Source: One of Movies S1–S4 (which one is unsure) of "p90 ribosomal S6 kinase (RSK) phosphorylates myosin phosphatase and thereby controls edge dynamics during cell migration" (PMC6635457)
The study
The authors use cultured mammalian cells to ask how ERK/RSK signalling connects to the myosin machinery in migration. They test MYPT1, the targeting subunit of myosin phosphatase, and its site Ser-507, using mutants that cannot be phosphorylated (S507A) or mimic phosphorylation (S507D).

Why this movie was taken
It belongs to a set comparing steady-state edge dynamics of Cos7 cells. All were co-transfected with FLAG-PP1C (the phosphatase catalytic subunit), Emerald-LifeAct, and one of: empty vector, HA-MYPT1 wild type, S507A or S507D. Which applies here is unknown. Emerald-LifeAct labels actin, shown in grey (brighter means more signal). Single panel, spinning-disk confocal, 60× objective. The methods give one frame every 5–10 s for 10 min; the exact interval for this file is not stated. No clock or scale bar.

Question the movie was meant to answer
How does the cell edge move over time, and how is actin arranged at and behind it?

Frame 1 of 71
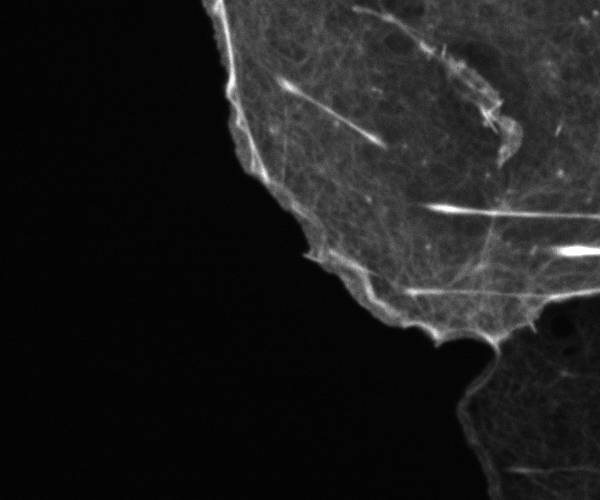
The flat margin of a Cos7 cell is where two actin machines compete. In migrating cells generally, branched actin polymerises against the membrane and pushes it outward, while myosin II behind it pulls on bundles anchored at adhesions. Myosin phosphatase (PP1C targeted by MYPT1) dephosphorylates the myosin light chain and so lowers that pull. The experiment asks whether MYPT1 Ser-507 alters this balance and, with it, edge movement; which construct this cell carries is unknown.

Here the cell holds a narrow, ruffled lamellipodium along much of its free edge, a LifeAct-rich band only a small fraction of the cell's width. A brighter, kinked actin bundle lies just behind part of it, probably a transverse arc or a ruffle folding back. Elsewhere the edge is a taut cable, and near the neighbouring cell it bows inward between pointed corners, as expected where contractile actin spans adhesion sites. A few thick, straight stress fibres end in bright, tapered tips, probably at focal adhesions, so some contractility persists over a fine cortical meshwork. The irregular, spiky actin band farther inside is probably a dorsal ruffle or an overlapping cell border. The dimmer neighbour probably expresses less LifeAct. One frame cannot say whether the edge is advancing or retracting.

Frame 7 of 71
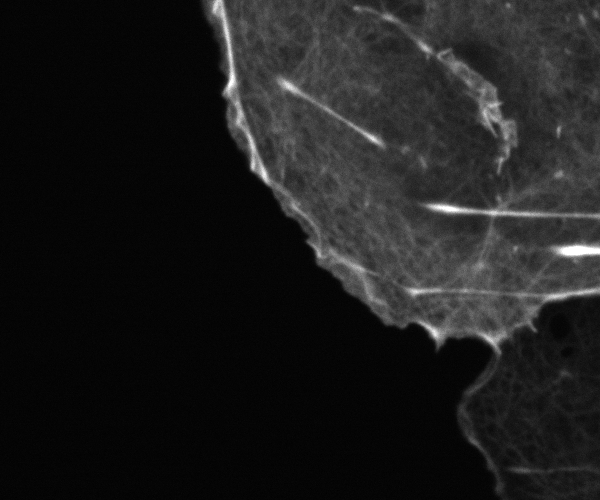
Over six intervals (roughly 30–60 s), this cell rebuilds the actin at its margin and, if anything, loses a little ground. The kinked bundle behind the lower lamellipodium fades steadily into a broader, more even sheet. The edge beside the bundle's upper part creeps out slightly, while beside its lower part it draws in, and the rim becomes finely scalloped. A ruffle settling flat as branched actin fills in ahead of it would fit; a bundle disassembling is the alternative. The pointed projection just above draws back. Higher up, the thin fringe outside the lower end of the edge cable withdraws most of all, and a fine new bundle sharpens along the margin, so small protrusion and larger withdrawal occur side by side.

The thick stress fibres and their tips stay put, suggesting stable anchorage and sustained tension, although LifeAct does not report myosin activity. The inner spiky band keeps its place while its rounded lobe collapses into a narrow, crumpled strip, favouring a membrane ruffle or overlapping border over a contractile bundle. The neighbour's lower margin retreats slightly.

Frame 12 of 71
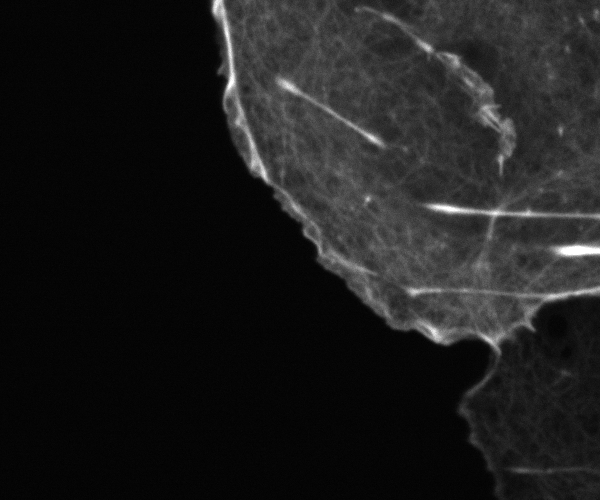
The cell now extends its lamellipodium sideways into an edge that had been held concave. Beside the pointed corner nearest the neighbour, the taut, inward-bowed margin changes little at first. Then, over the last two intervals or so, a thin actin sheet fills the notch and rounds off the point. The old bright cable remains just behind the new rim, so branched actin probably polymerised outward past a contractile bundle without that bundle first being dismantled. Local loss of tension or adhesion could also have helped; LifeAct cannot separate these.

This gain is local. The lower flank and the uppermost fringe both draw back over the same interval, and the remnant of the kinked bundle keeps dissolving into the sheet. Only beside the edge cable do small scallops push out again.

The stress fibres and their tips hold, so anchorage persists while the rim remodels. Ahead of a thick fibre, a cortical actin spot brightens where one had shone in frame 1 and faded; it could be an endocytic patch or a new adhesion. The neighbour's rounded bulge flattens and draws back, leaving a pointed, jagged margin that suggests retraction between remaining attachments.

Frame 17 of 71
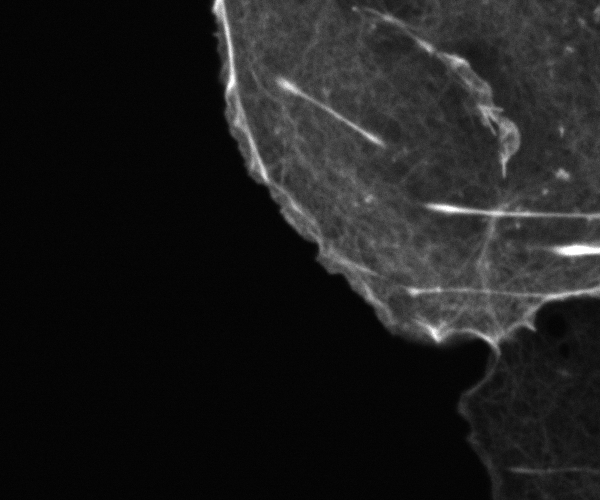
The sideways protrusion beside the neighbour first goes on growing and then fails. For about three intervals the actin sheet spreads outside the V-shaped corner and the arc, reaching its farthest point near frame 15. Then its rim blurs and dims to a faint fringe, while the cable behind it sharpens into a bright V and an inward-bowed arc. The blurring suggests that the sheet lifted off as a ruffle, although branched actin disassembling faster than it was replaced would also dim it. Either way, the cable was never dismantled, and LifeAct cannot show whether myosin pull increased.

Farther up the same margin, separate scallops merge into a broader, more continuous lamellipodium outside the cable, with a modest outward gain. Protrusion is thus regulated locally along one edge. Near the top of the upper cable, one short, straight spike starts to project, probably a young filopodium.

The inner band's collapsed lobe swells again into a rounded fold, strengthening the case for motile membrane, either a ruffle or an overlapping border. New actin puncta cluster nearby, possibly endocytic patches. The thick stress fibres stay anchored, and the neighbour changes little.

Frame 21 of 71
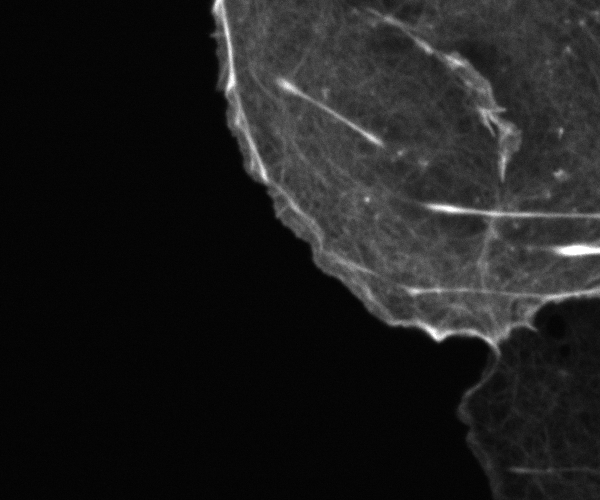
The cell exchanges ground along its margin, losing the short-lived protrusion near the neighbour while the lower flank advances. Over four intervals (about 20–40 s), the last faint fringe outside the V-shaped corner disappears. The edge there settles back onto the V's outer arm, leaving one crisp, actin-rich rim that runs from the lamellipodium through the corner into the concave arc. Loss of branched actin back to a pre-existing bundle would explain this, perhaps helped by contraction or new actin joining the rim; LifeAct cannot separate these.

Just up the margin, the lamellipodium fills its notches, becomes smoother and pushes out by roughly a third of its own width, most clearly around the former notch. Neighbouring stretches of edge therefore move in opposite directions at the same time. The short spike beside the upper cable lengthens.

The inner fold's rounded lobe shrinks again. This repeated swelling and collapse favours a ruffle, though a mobile overlapping border remains possible. In the cortex, a diffuse actin patch condenses into one sharp spot, and puncta brighten beyond the short stress fibre's inner end; their identity is unclear. The stress fibres hold their positions, so this turnover leaves the main anchorage intact.

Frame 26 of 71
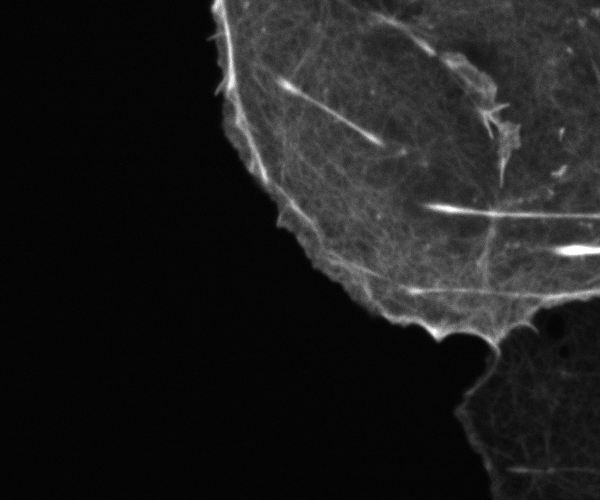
The cell now gains ground at its lower flank and beside the upper cable, while the concave arc near the neighbour draws in further. The flank sheet widens outside the old inner bundle, whose bend now lies clearly behind the rim, so branched actin is probably still polymerising outward from a fixed base. Growth is uneven: farther up, one stretch sharpens into a pointed corner with a thin rib, probably a small filament bundle or a fold. Beside the upper cable, straight spikes lengthen beyond the fringe, as growing filopodia would, and the sheet just below widens.

The bundle behind the lamellipodium lengthens faintly toward the end of the lowest stress fibre; the two may be connecting, but the link is too dim to confirm. The V-shaped corner keeps its shape but retreats slightly with the arc beside it, while the thick fibres hold, so anchorage farther in still does not dictate rim behaviour.

The sharp cortical spot, which had lasted about ten intervals, fades within about three. That favours a transient patch over a maturing adhesion. The inner fold's upper part opens into a rimmed lobe, again like moving membrane, and the ragged margin near the cell contact smooths into an arc.

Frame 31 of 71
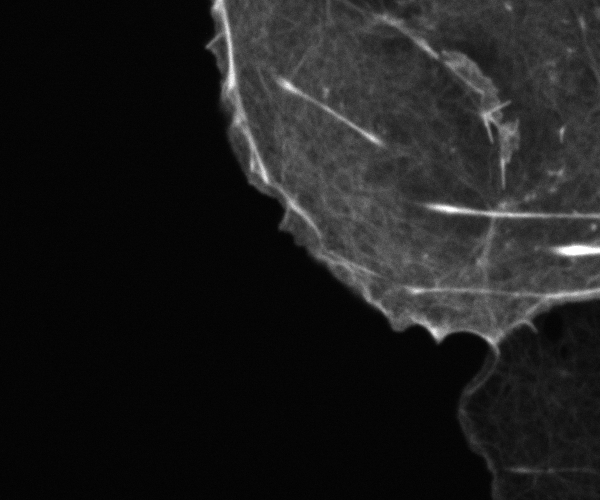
The cell's lower lamellipodium gives back some of its recent gain while small protrusions appear on either side, so the margin redistributes ground more than it advances. The sheet outside the old bundle's bend narrows and the bundle stays put, suggesting that actin disassembly or rearward flow now outpaces polymerisation there. Close to the V-shaped corner, a small lobe emerges within about two intervals and sharpens into a second point with a shallow concave edge between them. A new attachment could hold that point, but no adhesion marker shows it. The ribbed corner persists as the notch above it deepens.

Above the notch, a thin lobe grows past the lower end of the edge cable. Farther up, the upper spike keeps lengthening and an actin web fills the angle between it and the cable, making a triangular projection, while the lower spike disappears. Branched actin probably assembles beside the spike's bundle, so sheet and filopodium grow together.

The neighbour's concave margin gains a faint outer fringe and its blunt point rounds off. Puncta beyond the short fibre's inner end fade, favouring transient patches. The inner fold's lower lobe narrows while its upper lobe stays a rimmed sheet, and the stress fibres hold.

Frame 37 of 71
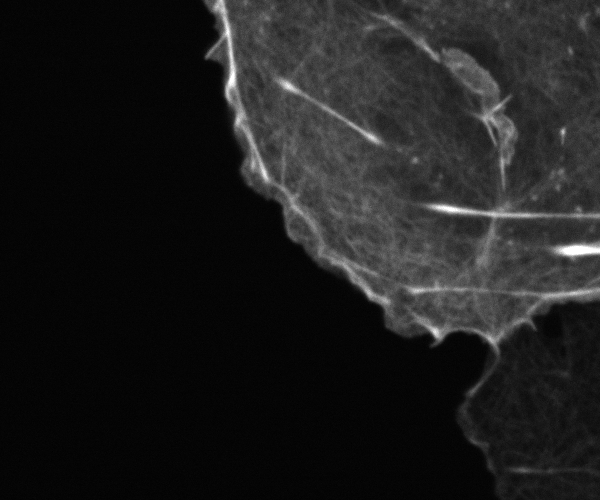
The cell turns two pointed parts of its lower margin into rounded lobes while the stretch between them retracts and sends its rim actin inward. The ribbed corner broadens stepwise as a thin sheet grows outside the cable, leaving its rib behind the new rim. Near the V-shaped corner, the second point swells into a wider lobe, probably as branched actin fills in, which weakens the idea that a lasting attachment held it. Between these lobes the edge loses ground and thickens into a bright bundle. That bundle's lower end then moves inward, off the edge, by about half a lamellipodium width. This is rearward movement of rim actin seen directly, although LifeAct cannot show whether myosin drives it.

The fringe beside the upper cable thins, apart from the long spike, whose tip sweeps along the edge toward the flank. A lobe grows at the cable's lower end. The inner bundle reaches nearly to the lowest stress fibre's tip, and the thick fibres hold.

The neighbour loses its new fringe and its blunt bulge becomes notched, suggesting local retraction. The inner fold's upper lobe widens into a rounded sheet. The sheet and a straight spike project to the same side of a smooth cable, as at the free margin, so an overlapping cell edge now seems likelier than a dorsal ruffle.

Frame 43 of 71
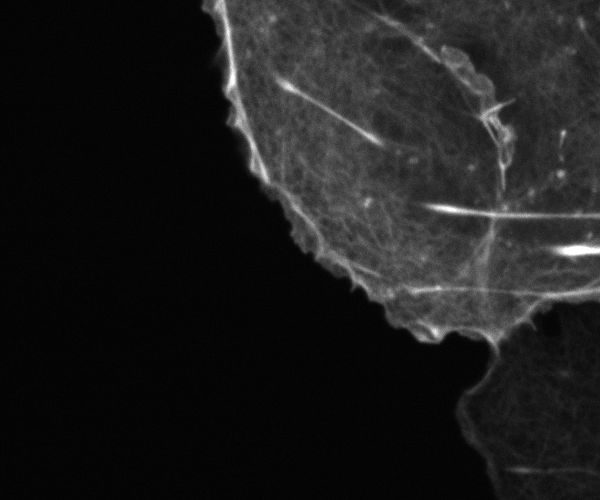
The cell now withdraws the lobes above its lower flank and protrudes again around the V-shaped corner near the neighbour. The ribbed lobe draws back a little and its rim turns jagged, while the lobe at the cable's lower end shrinks and the fringe along the upper cable withdraws strongly. The cable behind them stays put. Between the flank and the V, the bright rim bundle continues inward, and its end hooks into a knot beside the lowest stress fibre's tip. It has now travelled about one lamellipodium width from the edge since frame 31, as actin carried rearward would.

The long spike on the upper cable dims and blurs over the last two or three intervals without shortening to its base. It probably swings out of the focal plane rather than disassembling.

At the V-shaped corner, a small, bright-rimmed lobe rounds off the point in the last two or three intervals, and a thin fringe enters the concave arc. This repeats the earlier sideways protrusion past a standing bundle; the bright rim suggests a fold or ruffle.

The inner bundle's link to the lowest stress fibre dims again. The thick fibres hold. A cortical actin patch brightens at the site ahead of a thick fibre that lit up before, its identity unclear. The inner fold breaks into smaller lobes, and the neighbour's notched margin smooths.

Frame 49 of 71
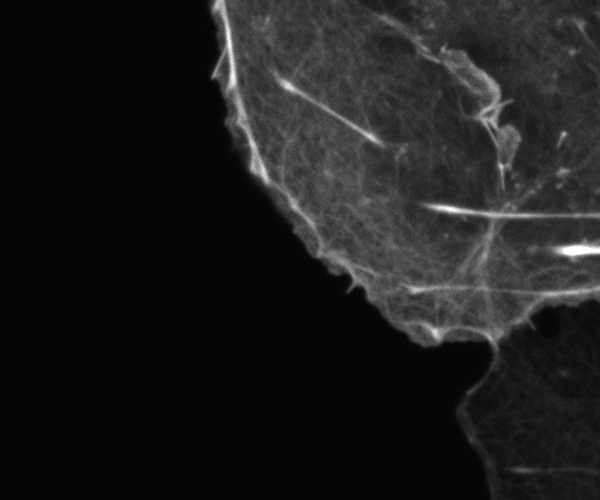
The cell carries its lamellipodium back across the concave stretch beside the V-shaped corner, again without dismantling the cable there. An actin sheet fills the arc progressively until the outer edge is nearly straight, with the cable still visible as a bright arch behind it. This second protrusion past the same cable strengthens the view that branched actin can push outward while the bundle persists, although LifeAct cannot show whether its tension fell.

Farther up, the lower-flank lobes shrink into a smoother fringe, while a short spike lengthens from the rim. Beside the upper cable, the fringe regrows and the long spike becomes sharp again late, displaced along the cable toward the flank from where it blurred. It is therefore probably the same filopodium, gliding sideways. In other cells, lateral drift of filopodia is attributed to tip polymerisation combined with rearward actin flow (PMC7296148); that is only a candidate here.

The cortical patch spreads, then fades within about four intervals, favouring transient assembly over a maturing adhesion. The inner fold's upper lobes merge and its lower lobe swells, while the diffuse band beneath resolves into diverging strands. The thick stress fibres hold, and the neighbour's outer fringe narrows.

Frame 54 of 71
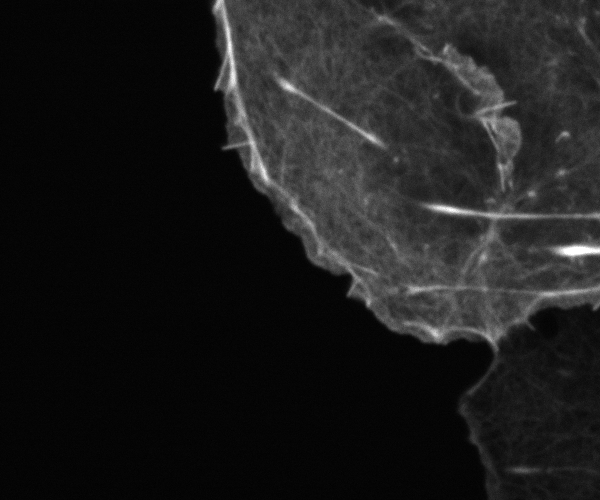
The cell advances the middle of its lower flank while largely keeping the sheet it has built beside the V-shaped corner. From about the second interval, the lamellipodium widens outside the inner bundle and wraps around the formerly ribbed corner, leaving that bundle behind the rim. Near the neighbour, the lobe at the V draws back, but the sheet in the arc loses only a small part of its width. Unlike the first sideways protrusion, which was failing within five intervals, this one has outlasted its formation.

Bundled and sheet-like actin also combine at the rim. A second straight spike appears across the upper fringe. It is blurred at first and sharp within about two intervals, so it may have swung into the focal plane rather than grown there. The long spike above it continues to glide toward it along the cable. The spike lower down persists, then becomes one side of a small triangular web in the last interval, probably as branched actin fills in beside it.

A faint bundle sharpens in the cortex behind the advancing flank. The inner fold's lower lobe keeps swelling, the thick stress fibres hold, and the neighbour barely changes.

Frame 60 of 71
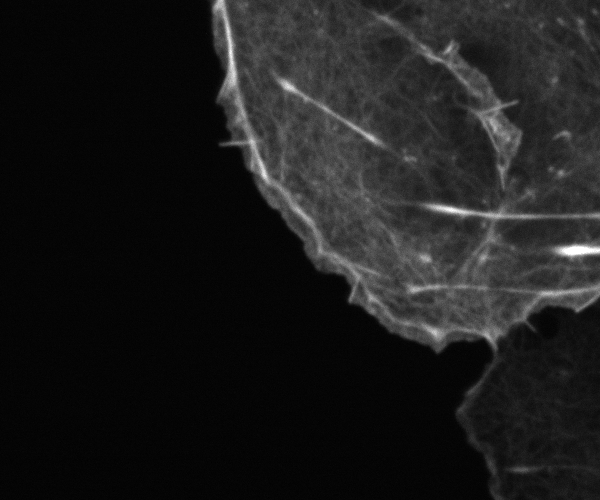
The cell consolidates its margin, joining separate actin segments into a nearly continuous bundle behind a smoother lamellipodium. The lower part of the flank and the V-shaped corner move outward by a fraction of the sheet's width as the scallops even out, and a line of actin now links the flank bundle to the corner. Lamellipodial filaments flowing rearward and bundling could supply it, as in transverse arcs of other cells, but LifeAct cannot show that myosin does this.

The corner grows outward into a sharp tip over the last few intervals. The neighbouring arch stays bright and in place behind a sheet that now forms a smooth outer rim, so the bundle still persists beneath the protrusion.

Higher up, the long spike keeps gliding along the cable and its base merges with the web ahead of it. The second spike barely lengthens but stands clearer as the fringe around it retreats. Sideways gliding suits a filopodium better than a retraction fibre fixed at its tip.

Cortical patches flare near the lowest fibre's end, fade, then one brightens again, favouring repeated transient assembly. The inner fold's rounded lobe crumples into an angular one. The thick stress fibres hold, and the neighbour shifts only slightly.

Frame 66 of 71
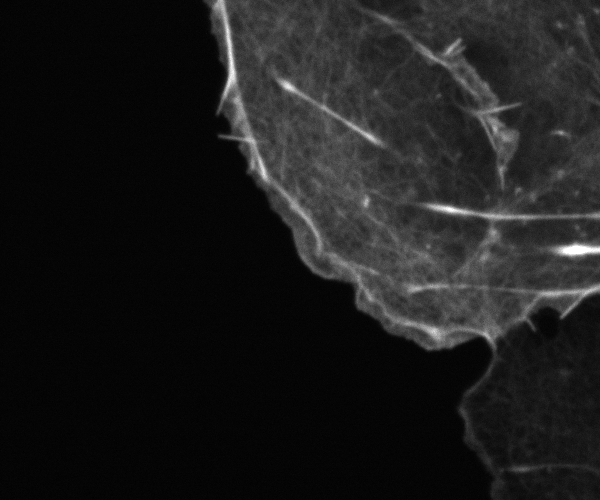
The cell now advances a smooth, rounded lamellipodial lobe from its lower flank while withdrawing actin webs elsewhere, so local gain and loss still coexist. The sheet widens progressively outside the inner bundle's bend while the bundle barely moves, again as expected if branched actin assembles outward from a stable base. Just below, the spike loses its sharp tip as surrounding actin turns it into the blunt shoulder of a sheet. At the V-shaped corner, the tip blunts late as the sheet swells on the arc's near side and thins slightly toward the cell contact, with the arch still bright behind it.

Higher up and near the cell contact, triangular webs recede and leave straight spikes standing clear. Bundles there outlast the branched actin beside them. All three spikes also shift along the margin, and the two on the upper cable approach each other, so filopodia gliding sideways fit better than retraction fibres held at their tips.

The cortical patch near the lowest fibre flares, then disperses, while another brightens ahead of a thick fibre at the site that has lit up before, fitting repeated transient assembly. The inner fold's lower lobe narrows, the stress fibres hold, and the neighbour's point blunts slightly.

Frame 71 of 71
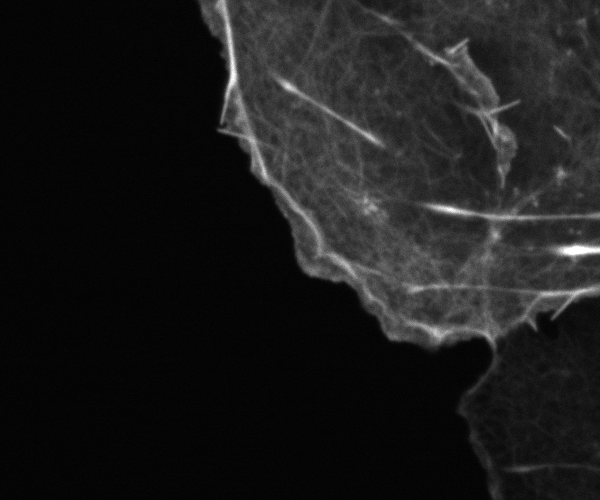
The cell ends the movie still redistributing protrusion along its margin. The lower-flank lobe pauses for about two intervals, then advances again and turns angular, while the blunt shoulder below it draws back toward the bundle. The next stretch pushes out a small corner late on, and the sheet in the arc beside the V-shaped corner narrows slightly. The flank bundle brightens where the shoulder withdrew, as if lamellipodial actin were folding back or flowing into it, though local assembly could look the same.

A wider fringe spreads outside the uppermost cable, but the fringe at the cable's lower end retreats. The two straight spikes on the cable glide together until their tips nearly meet, and one near the cell contact shifts sideways, so their tips are probably not firmly anchored. Its neighbour regains a small web.

Ahead of the thick fibre, the cortical spot breaks up and spreads into a cluster of spots, larger than a single endocytic pit would be expected to look. The inner fold reshapes again, and the thick stress fibres hold.

Overall, branched actin cycles outside lasting bundles. The lower flank and V-shaped corner end up to about a lamellipodium width farther out, but the margin as a whole gains little; without the construct's identity, this cannot be attributed to Ser-507.

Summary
Branched actin probably pushes this Cos7 cell's membrane outward, while bundles behind it, anchored at presumed adhesions, resist or pull. At 5–10 s per frame the movie spans about 6–12 min; if it fills the stated 10 min, one frame is about 8.6 s. The cell kept a narrow lamellipodium and redistributed ground along its margin rather than migrating. By the concave arc near the neighbour, a sheet began to fill in at frames 11–12, peaked near 15 and was gone by 21. It returned between about 40 and 49 and then stayed, with only small fluctuations, to 71. The lower flank cycled out of phase: it gained from 17 to 26, receded until about 43–49, and advanced from about 50 onward. The arc's bundle held its place behind both sheets, and flank segments joined by frame 60. Between 31 and 43, rim actin from the flank moved inward by about one lamellipodium width. The thick stress fibres barely moved, suggesting stable anchorage.

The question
The movie partly answers it. The edge alternates between local protrusion and retraction, with neighbouring stretches out of phase (arc: frames 12–21 and 43–49; flank: 17–49 and 54–71). The margin as a whole gains only about a quarter of a lamellipodium width. The lasting gains lie at the lower-flank lobe and the stretch up to the V-shaped corner, each up to about one lamellipodium width (1, 71). In the three companion movies, one cell each, the edge advances roughly ten times as far or more, and thick straight stress fibres are less prominent. Actin here forms a thin sheet or spikes at the rim, a cable or arc-like bundle just behind, a fine cortical meshwork, and anchored stress fibres farther in (17, 37, 54, 71). Speeds cannot be given without a scale bar and exact interval. LifeAct shows neither myosin activity nor adhesions. With the construct unknown, a quiet, bundle-rich cell says nothing about Ser-507.

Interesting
First, sheets twice grew past the same bundle at the arc; the first failed within about ten intervals and the second lasted to the end. Protrusion may therefore need only a local shift in assembly, not bundle removal. I am confident of the pattern but not the cause. Imaging labelled Arp2/3, myosin light chain and paxillin together, then inhibiting Arp2/3 or ROCK, would test it.

Second, straight spikes glided along the edge. One appeared by frame 17, blurred at 41–47, probably out of focus, and by 71 had moved several lamellipodium widths to meet another coming the other way. Drifting filopodia are known in other cells, where drift slows when rearward actin flow is reduced (PMC7296148) and some filopodia become arcs (PMC2910478). I am confident of the gliding, not the mechanism. The inner fold carries a sheet and spikes on one side of a smooth cable, like the free margin, so an overlapping cell edge is likelier than a dorsal ruffle. Z-stacks with a membrane dye, or mixed cells carrying differently coloured LifeAct, would separate these.

Third, one cortical site ahead of a thick fibre lit up four times (frames 1–3, 12–22, 39–47, 65–71) and was quiet between. Few other places in the cortex did this, so chance is unlikely. A recurrent endocytic hotspot or a podosome-like structure would fit; I cannot choose. Faster imaging with clathrin, cortactin and vinculin markers would test it.

